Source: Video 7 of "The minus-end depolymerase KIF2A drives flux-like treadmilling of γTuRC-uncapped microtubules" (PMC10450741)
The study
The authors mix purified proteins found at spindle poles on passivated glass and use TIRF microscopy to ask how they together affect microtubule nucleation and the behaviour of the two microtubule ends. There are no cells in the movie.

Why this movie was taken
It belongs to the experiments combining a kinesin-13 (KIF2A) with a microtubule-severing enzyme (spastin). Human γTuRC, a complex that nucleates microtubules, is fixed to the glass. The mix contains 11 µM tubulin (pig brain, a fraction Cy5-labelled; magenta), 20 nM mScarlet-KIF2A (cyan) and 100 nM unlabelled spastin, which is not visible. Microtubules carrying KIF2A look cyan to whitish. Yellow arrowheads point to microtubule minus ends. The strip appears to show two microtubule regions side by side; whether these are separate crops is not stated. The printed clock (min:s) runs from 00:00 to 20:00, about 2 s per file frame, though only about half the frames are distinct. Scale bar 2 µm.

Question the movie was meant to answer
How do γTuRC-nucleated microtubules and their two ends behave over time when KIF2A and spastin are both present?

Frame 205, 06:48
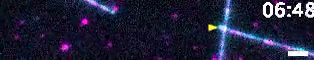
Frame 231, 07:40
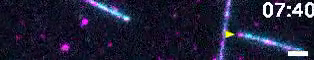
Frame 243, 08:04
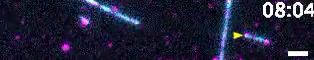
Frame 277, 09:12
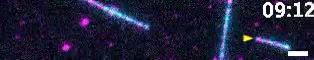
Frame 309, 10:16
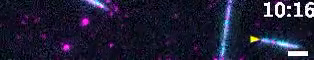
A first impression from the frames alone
Rescue occurs at a tubulin-rich patch that arose in old lattice, and a later collapse runs through once the patch is gone. Frames: tubulin becomes enriched at one place well behind the growing tip, clearly by about 06:00 and perhaps faintly earlier. Plus-end collapse slows there at 07:56-08:04 and growth resumes there by 08:12. The second collapse, from 10:24, is not rescued. The patch is no longer obvious by about 10:16, and no comparable spot remains on the glass at 10:44 after the filament has gone, which argues against stuck tubulin. Known: spastin-made sites refilled with GTP-tubulin can promote rescue. Inference: this may be one repair site that worked as a rescue site until it aged or was lost, giving a contrast within a single filament. Caveats: one event, desorption or bleaching of a glass-bound spot is possible, and KIF2A was also present.

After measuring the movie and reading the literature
Microtubule regrowth at a bright spot, possibly chance
One microtubule treated with KIF2A and spastin stopped shrinking and regrew at a tubulin-bright spot, but so much of that filament was bright that a chance match is likely, and the movie cannot show whether the spot was a repair site.

The tests that would settle cause cannot be run: there is no second tubulin colour, spastin is invisible, and there is one rescue. Two tests that could be run went against stronger readings, including my own first one.

What is seen. On one filament a tubulin-bright patch strengthens, the shrinking plus end turns within about 0.2 µm of it at 08:08-08:12, the patch fades by about 09:05, and a later collapse runs to the end. No spot stays on the glass. KIF2A does not rise with it. The reader's description is therefore mostly right, with two corrections: a weaker stripe was already there from the time the tip grew past, and the patch was gone about 80 s before the second collapse.

Why the link to rescue is weak. Before the collapse, 31% of the old lattice was brighter than 1.4 times its median and 47% lay within 0.2 µm of such a place. Landing near a bright place is thus close to chance, although this was the brightest peak. Slowing began about 0.5 µm before the patch edge. The diagonal filament shrank past a growth-born stripe of similar brightness without stopping at it, although it was rescued a little further on, off screen. The second collapse also ran through a smaller bright site.

What the patch is. A model fit suggests that extra signal moved about 1 µm toward the older stripe. An independent tracker supports only 0.2-0.3 µm before the two blend. It finds no track moving 0.4 µm or more in 0 of 15 in this movie or 0 of 11 in Video 6, against 4 of 30 in Video 3, where spastin is absent. A wandering streak in published Fig. 5C remains suggestive, but I no longer prefer a moving body. Local incorporation, merging spots and uneven labelling are not separated. The old lattice does lose tubulin signal while another filament hardly bleaches, which would suit exchange by spastin, yet refilling from the same labelled pool should not overshoot fresh lattice.

Context. Spastin-made GTP-tubulin islands that raise rescue rates are established with proper markers (PMC13229199). The source figure for spastin alone already shows rescues and uneven stripes. What remains here is one unmarked possible example with KIF2A present. The event is real; whether it is a repair site acting in rescue cannot be told, and I score it low.

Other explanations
(a) Repair island that caused the rescue and then aged or was lost, about 25%. For: turn near the centre; old lattice loses tubulin signal (84 to 42 at x=256-263, 40-400 s) while the vertical filament's peak falls only 120 to 113; spastin-made islands promote rescue in PMC13229199. Against: the stripe predates the rise; refilling from the same 5.4%-labelled pool should restore rather than exceed fresh lattice; chance match common; n=1. Note that some spots as bright as this are growth-born, so brightness alone cannot exclude or prove repair.
(b) Mobile tubulin-rich body stopping the tip, about 6% as a cause. For: model fit, wandering streak on another filament in Fig. 5C. Against: 0 of 3 tracks moved 4 px or more here, 0 of 15 over this movie; moving tracks occurred only in V3, without spastin. After about 320 s the 245 mark itself became unreliable (242-245.5 px, up to ±2.0), so sliding or blending cannot be excluded then.
(c) Several separate events at neighbouring sites mimicking motion: possible, fits the stepwise positions.
(d) Stuck glass tubulin, <5%.
(e) Drift, bleaching, saturation: unlikely.
(f) Second overlapping microtubule: unlikely, no matching KIF2A rise.
(g) Rescue by bound spastin or KIF2A regardless of tubulin: open, spastin is unlabelled.

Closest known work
Nearest opened: PMC13229199. Spastin plus ATP inserts GTP-tubulin along the lattice; rescue frequency at 12 µM tubulin is 31.7 per min against 6.8 with ATPγS. It also cites the rival view that passive spastin binding causes rescue. Same: spastin, ATP, similar tubulin. Differs: no KIF2A, repair marked by separate colour and EB1, many filaments. What is left as new here: at most one unmarked example with KIF2A present.
Abstract only: PMC3260198 (GMPCPP islands promote rescue; preformed), PMC7280784 (CLASP-assisted repair), PMC3521757 (spastin diffuses on microtubules; no tubulin cargo stated).
Searches for mobile tubulin on lattices found no match; titles and abstracts only.

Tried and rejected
Mobile body as lead explanation: withdrawn. Drift of features on the vertical filament read from peak lists in a check: withdrawn; the tracker gives net 2.2 px or less in 7 of 7 tracks. Tracker limits: it found static stripes everywhere but has no planted moving case, cannot link jumps over 3 px per window and cannot split blended peaks, so it weakens motion without disproving it. V3 moving tracks may come from crossings or the wide line. V3 earlier lines: two usable, one missed its filament. V5 bright spots are crossings. V6 stripe at x=240 is a crossing. Tip fits after about 544 s are hidden by the scale bar. Fit residuals of 13-15 after merging make those amplitudes approximate. Glass, drift, bleaching and overlap rejected as above. Not possible with this movie: second tubulin colour, labelled or ATPase-dead spastin.

